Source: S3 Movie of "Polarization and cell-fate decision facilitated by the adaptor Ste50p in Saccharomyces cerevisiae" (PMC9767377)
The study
The authors film single budding yeast cells (Saccharomyces cerevisiae) exposed to mating pheromone (α-factor), which can make cells grow a mating projection called a shmoo. They follow the adaptor protein Ste50p, part of the pheromone signalling pathway, and cell shape over time.

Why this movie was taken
It belongs to the single-cell time-lapse series on where Ste50p is in the cell during the pheromone response. The strain is described as ste50Δ bar1Δ carrying GFP-tagged wild-type STE50 on a low-copy centromere plasmid under its natural promoter. Two panels appear to show the same field: left, greyscale fluorescence (Ste50p-GFP, brighter means more protein); right, DIC (cell outline and shape). There are 33 frames. The series was imaged every 10 min for 8-12 h in total, but the interval and start time of this clip are not printed. The α-factor dose is not stated for this movie (2 µM in most of the paper's experiments). No scale bar is visible.

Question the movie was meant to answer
How is Ste50p distributed in the cell over time in pheromone, and how, if at all, does this relate to cell shape?

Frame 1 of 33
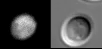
This is a single haploid MATa yeast cell whose pheromone pathway runs from the α-factor receptor Ste2p through Gβγ to the kinase Ste20p and the MAP kinase cascade Ste11p, Ste7p and Fus3p/Kss1p. From other work, Ste50p binds Ste11p through its SAM domain and uses its RA domain to contact membrane partners such as Cdc42p and Opy2p, helping to bring Ste11p to its activator. Sustained signalling arrests the cell in G1 and directs Cdc42p, actin and secretion to one cortical site, where a shmoo grows. Because the chromosomal STE50 is deleted, the tagged copy supplies all the cell's Ste50p. Without the Bar1p protease, α-factor persists, so the response can last for hours. The movie asks whether Ste50p stays dispersed or gathers somewhere, and whether that place and time match the change in shape.

For now the cell is unpolarized: it is round to slightly oval, with no bud or projection. Ste50p-GFP fills the cytoplasm, with no distinct patch at the cortex. It is somewhat richer on one side and weaker in areas that are probably vacuole, so this unevenness need not mean recruitment. The cell may already be sensing pheromone, since the clip's start time is unknown.

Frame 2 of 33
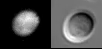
The cell is still unpolarized: its DIC outline stays nearly round, with no bud or mating projection. Ste50p-GFP remains spread through the cytoplasm, but it is now somewhat brighter overall and more concentrated in the half that was already richer. The brightest part lies mostly inside the cell, and a faint, slightly angular edge of signal reaches the cortex on that side.

That edge could be the first sign of a polarity site, where Cdc42p would gather and Ste50p could be held through its membrane partners. One frame cannot establish this. Cytoplasm displaced by a vacuole or a small change in focus or cell orientation could give the same unevenness, and the brightness gain is too small to show new Ste50p synthesis. A cortical patch that persists here and is followed by outgrowth would support recruitment before the shape change.

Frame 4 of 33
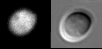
Ste50p briefly concentrates at the cortical edge flagged earlier, but the cell does not keep it there. In frame 3 a small, bright Ste50p-GFP patch sits at that corner of the cell; by frame 4 it is gone, and the protein is spread through the cytoplasm again, brightest in the interior and with one dimmer pocket that is probably vacuole. The cell has made no projection: its DIC outline is still smooth and slightly oval.

The faint edge and then the patch at the same place make a tentative polarity site more plausible than I could say before, and a patch with no bulge would put recruitment ahead of growth. From other work, early pheromone polarity sites often assemble, dissolve and move before actin and secretion stabilize one. Ste50p may be following such a Cdc42p site, but the cell's softer fluorescent edge in frame 4 means a focus change could also have hidden the patch. Its return, here or elsewhere, would help decide.

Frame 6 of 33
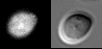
The cell is starting to polarize its growth at the cortical site where Ste50p-GFP gathered briefly in frame 3. The DIC outline, smooth in frame 4, develops a blunt corner there in frame 5, and by frame 6 the cell is egg-shaped, tapering to that end. Cdc42p is probably now directing actin cables and secretory vesicles to this spot, adding membrane and wall in the first step toward a shmoo. Because the corner lasts two frames, the polarity-site reading gains support over a focus artefact.

Ste50p reaches into the new tip, as a pointed edge in frame 5 and a small, weak spot just inside it in frame 6. Most of it stays cytoplasmic, so this enrichment is slight and could partly be cytoplasm filling the bulge. Still, the frame 3 patch preceded any visible bulge, consistent with recruitment before growth. The brighter interior area in frame 6 is new and unexplained; it may be thicker cytoplasm between organelles.

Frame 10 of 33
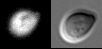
The cell keeps growing at the site it chose, turning the blunt corner into a young shmoo. The tip extends gradually over these four frames, and by frames 9 and 10 one flank has become slightly concave, so growth is now confined to a narrow cap. This fits a stable Cdc42p site focusing secretion, with little expansion elsewhere.

Ste50p does not stay concentrated there. It reaches the pointed edge in frame 7, but in frames 8 to 10 the tip is dimmer than the cell body, and the weak spot of frame 6 has gone. Outgrowth therefore continues without a visible Ste50p patch. Recruitment may be brief or recurrent, or too slight to see against the cytoplasmic pool in a thin tip.

The brightest Ste50p area shifts within the body, and in frames 9 and 10 sits toward the rear. A darker pocket in frame 10, probably vacuole, suggests moving organelles reshape the cytoplasm; without a nuclear marker, nuclear signal remains possible.

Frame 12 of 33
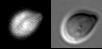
The cell keeps extending its projection from the same site, and the projection now stands out more clearly as a shmoo. The concave flank deepens by frame 12 while the opposite flank stays nearly straight and the rear stays round, as expected if a persistent Cdc42p site keeps delivering secretion to one small cap.

Ste50p enters the projection as it lengthens, so by frame 12 its fluorescence traces a tapered tip, but it remains dimmer there than in the body. I see no convincing cortical patch, so the visible outgrowth still does not require strong, continuous Ste50p accumulation. A small bound pool could be hidden by the cytoplasmic protein.

Inside the body, the brightest Ste50p area moves from the rear to a more central position in frame 11, then separates into two zones across a dimmer band in frame 12. Granules also shift in DIC, so organelles moving through the cytoplasm probably explain this better than new recruitment. The rounded central zone could include the nucleus, but nothing here identifies it.

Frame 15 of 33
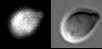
The cell narrows its growth zone further, so the tapered shmoo tip now ends in a small rounded knob. In DIC the tip extends in frames 14 and 15 and the concave flank becomes a shallow neck, while the body changes little. A tighter Cdc42p cap, probably with septins restraining growth at its base, could produce this. A bud beginning at the tip would look similar, but without a septin or cell-cycle marker I favour continued shmoo growth.

Ste50p fills the knob by frame 15 but stays clearly dimmer there than in the body. A slightly brighter tip edge in frame 13 does not persist, so it is weak evidence for renewed recruitment. The thin knob holds less cytoplasm, which could also hide a small bound pool.

The two zones of frame 12 dissolve by frame 13; the richest Ste50p area then lies toward the rear in frame 14 and along one flank in frame 15. Such wandering, alongside moving DIC granules, argues against a fixed binding site and makes a stable nuclear pool less likely.

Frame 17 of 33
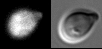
The cell keeps its polarity site and continues to shape the same projection, but only slowly: the body barely changes, while the tip becomes slightly fuller and its junction with the body more distinct by frame 17. Secretion is probably still confined to the tip, with the older wall at the neck yielding less. This remains compatible with a shmoo, and the small change does not settle whether a bud is forming.

Ste50p moves freely enough to occupy the whole projection, yet shows no lasting enrichment there. The tip brightens in frame 16, then is clearly dimmer than the body again in frame 17. That could be a brief recruitment, but more cytoplasm in focus would look the same.

In the body, the richest Ste50p area stays in the rear half, spreading from one flank along the rear by frame 17. A refractile structure in DIC, probably a granule or vacuole edge, moves inward meanwhile, so organelle rearrangement again seems the likelier cause.

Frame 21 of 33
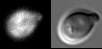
The cell holds its projection but is shifting growth away from it. The knob gains very little length, bending toward one flank with a sharp notch at its base there by frame 21, while the body broadens slightly and adds a few percent to the cell's outlined area. Some secretion probably still feeds the small cap, now slightly off its earlier axis, as the Cdc42p site can drift within a shmoo tip, and the rest may be spreading over the body wall. A narrower neck also keeps a bud possible, but the very slow enlargement of the knob argues against ordinary bud growth if frames are 10 min apart.

Ste50p remains in the knob, dimmer than in the body and without a lasting tip patch, so this slow reshaping proceeds without visible accumulation.

In the body, Ste50p surrounds a dimmer central zone in frame 18. In frame 19 bright areas lie to either side of it, including a compact focus close to the cortex on the flank behind the notch; that focus softens in frames 20 and 21. This could be brief recruitment, but a large organelle, probably the vacuole, pressing cytoplasm against the flank would look the same. The refractile structure meanwhile moves toward the rear, consistent with continuing organelle movement.

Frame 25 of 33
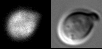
The cell has stopped lengthening its projection but has not stopped growing: over four frames the knob only hooks slightly further toward the notched flank, while the body becomes about 5% wider. Growth is probably spreading over the body wall as polarized secretion at the tip weakens; water uptake or a swelling vacuole could also widen it. The Cdc42p site may be leaving the tip, and in models of this process a polarity cap that wanders off the tip arrests the projection (PMC7872284). The lack of knob enlargement further weakens the bud reading.

Ste50p fades in the knob, from dim but clear in frame 22 to barely detectable in frame 25, although DIC still shows the knob. The protein may have drained back into the body, or the tip may have left the focal plane.

Meanwhile, Ste50p again becomes richer along the body flank just behind the notch in frame 22, peaks there in frame 23 at about the relative brightness of frame 3's patch, then spreads and weakens. That could be transient recruitment to a second polarity site, but no local bulge has formed there, and this focus runs into a wider band of rich cytoplasm. A dimmer zone toward the projection, clearest in frame 24, and shifting granules make cytoplasm displaced by a vacuole equally plausible. Outgrowth from that flank would favour recruitment.

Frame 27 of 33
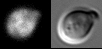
The cell's projection has stalled while its body goes on slowly widening: the hooked knob and the notch at its base look the same in DIC through frame 27, but the body is about 3% wider than in frame 25. The flank behind the notch, where Ste50p was rich around frame 23, has made no local bulge and moves outward only with the rest of the body. That weakens my suggestion of a second polarity site there, although two more frames are too few to exclude slow growth. Secretion at the tip is probably weak, with new membrane and wall now spread more evenly, though vacuole swelling could contribute.

Ste50p becomes slightly easier to see at the base of the projection in frame 27, as a dim, blunt shoulder rather than a cortical patch. Its partial return favours exchange with the body or a change in focus over lasting loss from the projection.

In the body, Ste50p leaves a dimmer zone toward the projection in frames 26 and 27 and gathers into a central band and a broad flank area. Another dim pocket appears at the rear, while DIC granules there rearrange between frames. Shifting vacuole lobes probably displace the cytoplasm, so this pattern need not reflect changing pathway activity.

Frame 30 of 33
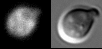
The cell still holds its stalled shmoo without starting another, and its growth remains spread over the body. In DIC the hooked knob looks at most slightly fuller by frame 30, whereas the body has become slightly larger and rounder again, now roughly 13% wider than in frame 17. Tip secretion is therefore probably weak relative to delivery elsewhere, unless the widening is mainly vacuole swelling.

Ste50p again becomes richer at the flank behind the notch, as a compact area in frames 29 and 30, close to where it peaked around frame 23. Its return keeps a weak or intermittent second polarity site possible, but that flank has no local bulge. The area is also broader than the small cortical patch of frame 3 and lies partly inside the cell. It borders a dim zone toward the projection that has lasted since frame 26, so a vacuole there may simply be crowding cytoplasm against the flank.

Elsewhere, Ste50p refills the dim rear pocket by frame 29, while the central band shifts and softens. The projection brightens briefly in frame 28 and then dims again, without a tip patch, which fits exchange with the body or a small focus change.

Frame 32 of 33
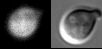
The cell keeps its stalled shmoo while its interior rearranges, moving most of the visible Ste50p into the rear half of the body, away from the projection. The compact area behind the notch broadens toward the rear in frame 31. By frame 32 the richer cytoplasm fills the rear, with a fairly distinct boundary across mid-body. A large vacuole toward the projection is the likeliest cause: in DIC that part is smoother, a thin line crosses the body in frame 31, and granules change on both sides of it. The remaining front signal could be cytoplasm above and below the vacuole. The rear zone is too broad to be only a nucleus.

The flank behind the notch loses its Ste50p focus and still makes no bulge, which further weakens the second polarity site idea. The hooked knob looks unchanged and contains only faint Ste50p, without a tip patch, so the cell maintains this late shape without visible accumulation there.

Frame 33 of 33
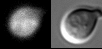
The cell keeps its shmoo and mixes its cytoplasm again, undoing much of the rear accumulation of frame 32. Ste50p now forms a broad mid-body band, richest at the centre and both flanks. The rear is dimmer, the front partly refilled, and a dim zone remains toward the projection. DIC granules rearrange too, so moving vacuole lobes probably explain this better than recruitment. One end of the band reaches the flank behind the notch, but the opposite flank is equally rich and neither bulges, so a second polarity site gains no support.

The projection's base looks slightly drawn out, but a small shift of the cell puts the knob at the image edge, so renewed growth cannot be judged. Ste50p is faint there, without a tip patch.

Across the clip, this cell first lengthens at one site with almost no widening, then stops lengthening from about frame 18 while its body slowly broadens, as if growth had lost its focus. One small cortical Ste50p patch, in frame 3, appears near the future projection before the first bulge. That fits early recruitment at the polarity site, but a single frame cannot prove it. Later Ste50p richness at the body flank led to no outgrowth. The rest of the growth and the stall proceed with Ste50p mostly cytoplasmic, though a weak bound pool could remain hidden.

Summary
The yeast cell senses α-factor through Ste2p and signals through Gβγ and a MAP kinase cascade, in which Ste50p helps bring Ste11p to its activator. In other work, this pathway arrests division and focuses Cdc42p, actin and secretion on one cortical site. Here the cell starts round, with Ste50p-GFP throughout its cytoplasm (frames 1–2). A small cortical patch appears in frame 3, about 45% brighter than the rest of the cortex, and is gone in frame 4. The cell forms a blunt corner at that site in frame 5 and becomes egg-shaped by frame 6. It extends a tapered shmoo through frame 12, then a rounded knob by frames 15–17, at first with almost no widening of the body. From about frame 18 lengthening all but stops and the knob hooks, yet the body keeps broadening, by roughly 13% between frames 17 and 30. Renewed tip growth in frame 33 cannot be judged because the image edge cuts the knob. Ste50p stays mostly in the body and shifts within it, probably around vacuoles. At 10 min per frame, the bulge begins about 40 min into the clip, which lasts about 5.3 h; neither the interval nor the time since pheromone addition is confirmed.

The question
The movie answers partly. Ste50p is mainly cytoplasmic throughout. It gathers in one small patch in frame 3, beside the future projection and before the first bulge in frames 5–6, and weaker edge or spot signals there in frames 2, 5 and 6 fit brief recruitment to the polarity site. In the study's first movie, patches recur at a site that then bulges, which supports this reading. Ste50p then enters the growing projection but is usually dimmer there than in the body (clear in frame 17), with no lasting tip patch. Visible accumulation is therefore not continuous during outgrowth. Later bright foci on the flank behind the notch (frames 19, 22–23 and 29–30) led to no outgrowth, so a local Ste50p-rich area does not by itself predict a projection. One cell and a single-frame patch cannot establish recurrence or cause, and a thin tip or focus change could hide bound protein.

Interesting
1. The cell stalls its only projection and hooks it while the body widens (frames 18–31). Growth seems to shift from one focused site to the whole body. The Cdc42p site may have drifted and weakened, perhaps as signalling adapted, or the vacuole may simply have swollen. The shape change is clear, the cause a guess. Imaging Bem1p or Spa2p with a pathway reporter would test it, with fresh α-factor to see whether lengthening resumes.

2. The projection narrows into a necked knob (frames 15–21). Septins, which in other work assemble at the base of mating projections (PMC12483322), may restrain its base, or the cell may have begun an abortive bud. I favour a shmoo, with moderate confidence, because enlargement is so slow. Cdc3p or Cdc10p, with Whi5p for G1 arrest, would distinguish these.

3. The cell's total Ste50p signal rises by about two thirds by frame 17 and then stays within about 10% of that, while its average brightness falls as the body widens. The cell probably adds Ste50p as it grows, and the late, weaker look is more likely spreading through a larger cell than loss. Bleaching, focus and display scaling could distort this, so confidence is low to moderate. Calibrated z-stacks with an inert fluorescent protein, plus timed Western blots, would test it; a vacuole membrane dye would also show whether vacuoles displace Ste50p.

